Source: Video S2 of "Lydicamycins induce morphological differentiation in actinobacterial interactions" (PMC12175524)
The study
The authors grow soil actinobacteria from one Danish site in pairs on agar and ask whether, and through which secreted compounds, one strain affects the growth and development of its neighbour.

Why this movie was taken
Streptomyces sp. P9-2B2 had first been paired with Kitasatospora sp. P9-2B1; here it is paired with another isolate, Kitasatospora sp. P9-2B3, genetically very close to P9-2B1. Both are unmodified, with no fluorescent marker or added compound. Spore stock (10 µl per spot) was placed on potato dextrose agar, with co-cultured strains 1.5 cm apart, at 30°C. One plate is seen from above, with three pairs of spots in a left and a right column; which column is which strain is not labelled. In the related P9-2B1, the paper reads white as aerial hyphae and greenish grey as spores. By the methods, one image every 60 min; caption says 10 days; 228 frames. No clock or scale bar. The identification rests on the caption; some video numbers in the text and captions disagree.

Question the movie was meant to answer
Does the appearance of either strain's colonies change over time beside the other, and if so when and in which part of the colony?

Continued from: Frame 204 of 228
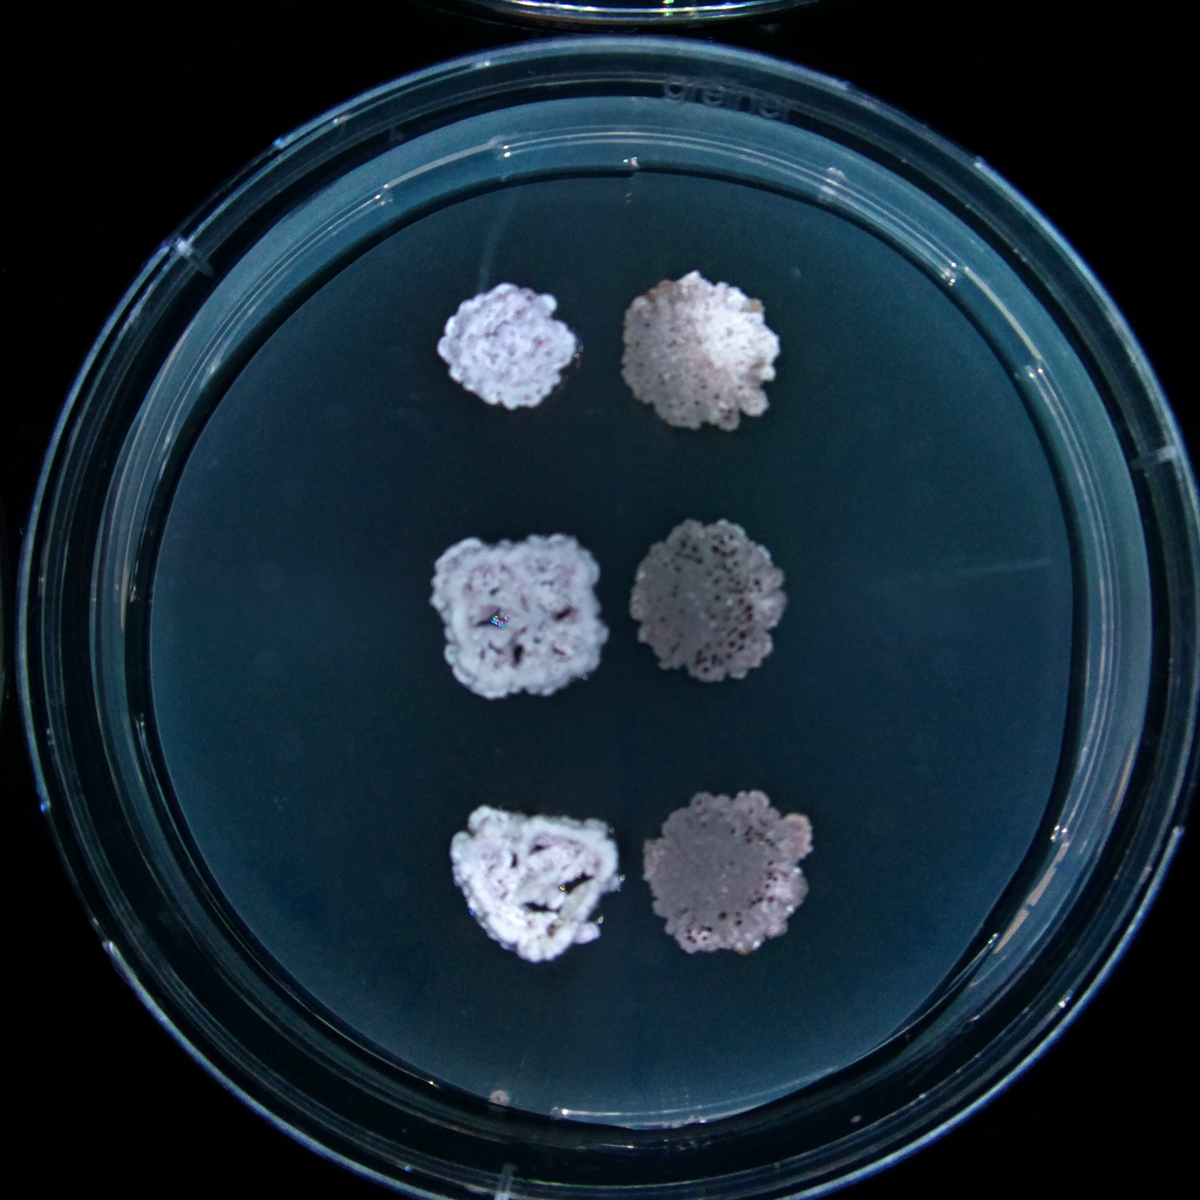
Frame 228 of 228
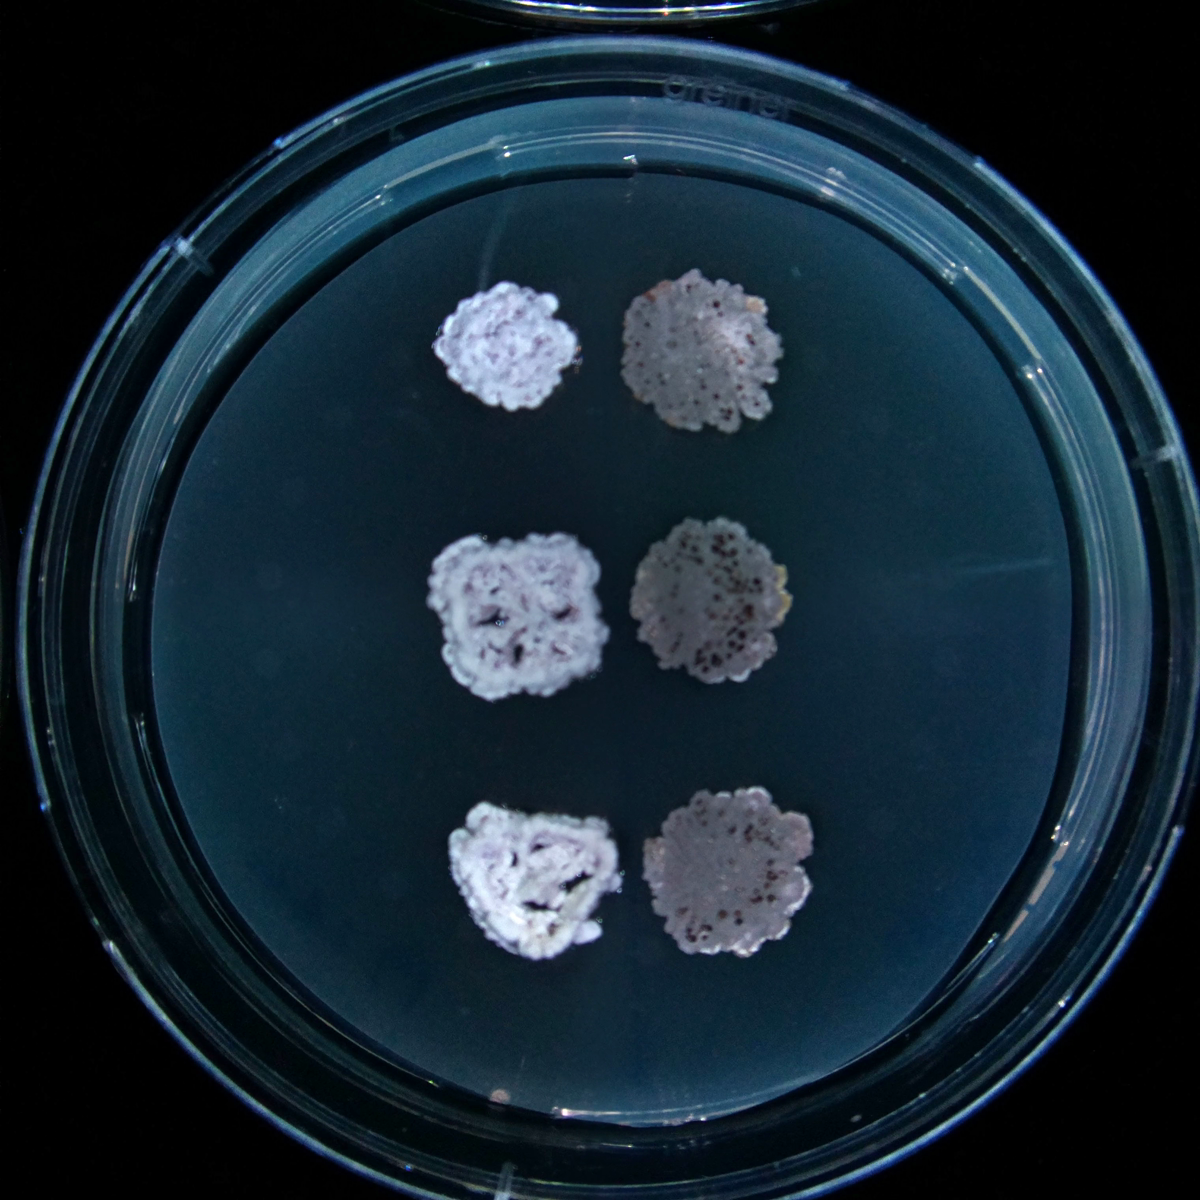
The right-column strain completes its wave of probable sporulation. In the top colony, grey spreads from the neighbour-facing side across most of the remaining white by about frames 216 to 220, sparing a pale far patch. This third colony repeats yellow, white, then grey, each starting nearest the partner. The lower two lose most remaining far-side white, and their dark specks enlarge, favouring accumulating exudate or deepening pits. P9-2B1 ends similarly grey beside P9-2B2 in the companion movie, consistent with Kitasatospora in this column.

From about frame 212 to 216, yellow tissue appears at the middle colony's far edge and grows, as that margin gains about 0.4 mm. It is probably young pigmented mycelium that has not raised aerial hyphae, though pigmented exudate is possible. Near edges remain almost still.

The left-column strain stays white without a directional response, and the two colonies of each pair still have not touched. The visible effect is therefore one-sided and acts at a distance. A diffusible partner cue fits best. Lydicamycin is a candidate, because P9-2B1 beside a lydicamycin-deficient P9-2B2 shows no such white and grey wave, but that pair used another strain. Without a solo P9-2B3 colony or chemistry, local nutrient or iron depletion remains possible.

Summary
Two filamentous soil bacteria grow from spores into substrate mycelium, which later raises aerial hyphae. Times assume one frame per hour.

The left-column strain forms visible lawns by about 12 h. Its two larger mats buckle and tear from about 35 h, and its colonies whiten at about 46 to 67 h, probably as aerial hyphae rise. It then stays white to the end (227 h). P9-2B2 grown alone in a companion movie buckles, tears and whitens in the same way, so this column is almost certainly Streptomyces P9-2B2 and the other Kitasatospora P9-2B3.

The right-column strain lags as thin grey mycelium. From about 70 to 100 h its lower two colonies grow more toward the partner. They then pass through three stages, each starting nearest the partner. In the middle colony, yellow, probably a secondary metabolite, spreads across at about 102 to 126 h. White aerial growth follows at about 135 to 153 h, and grey, probably maturing spores, from about 156 h. The bottom colony follows closely. The top colony runs about 20 h later in yellowing and 25 to 35 h later in whitening and greying. Near margins in the lower two almost stop while far margins keep extending, which fits earlier differentiation or local nutrient depletion near the partner.

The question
Yes for the right-column strain, P9-2B3: its middle and bottom colonies change from grey to yellow (from about frame 103), white (from about 136) and grey (from about 157), each change beginning on the neighbour-facing side and moving across the colony. The top pair repeats this later. The left-column strain whitens and tears but shows no consistent directional response, and does the same alone.

The movie answers when and where clearly, but the cause only partly. P9-2B1, placed on the other side of P9-2B2, shows the mirrored wave, so the partner sets the direction. Beside a lydicamycin-deficient P9-2B2, P9-2B1 yellows nearly all over and does not go through the white and grey wave, which makes lydicamycin a candidate for the later steps. That mutant also develops differently, and no solo P9-2B3 is shown, so nutrient or iron depletion remains possible.

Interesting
1. The right-column colony facing the smallest partner develops 20 to 35 h late, and white crosses it more slowly (frames 120 to 210). The partner's biomass or distance may set when a cue reaches threshold and how fast it spreads. Confidence is moderate, because only one pair differs and its right colony also started slowly. Varying partner inoculum and spacing, with spent agar, purified lydicamycin and solo controls, would test this.

2. Dark reddish-brown specks accumulate late in the right-column colonies, most densely toward the far side in the lower two (frames 175 to 228). They could be pigmented exudate or pits, perhaps reflecting metabolism in tissue that differentiated later. The pattern is clear but its meaning is uncertain. Close-up microscopy and mass spectrometry of sampled specks would distinguish these.

3. The two larger left-column mats tear into angular gaps, some of which narrow and partly refill (frames 36 to 98). Solo P9-2B2 tears too, whereas the lydicamycin-deficient strain shows no comparable tearing in its movies, so tearing needs no neighbour and depends on the colony's own physiology. Growth stress in a cohesive mycelium is likely, though drying agar, which visibly shrinks later, may contribute. Cultures at varied humidity and agar stiffness, with sectioning and viability staining to exclude lysis, would test this.

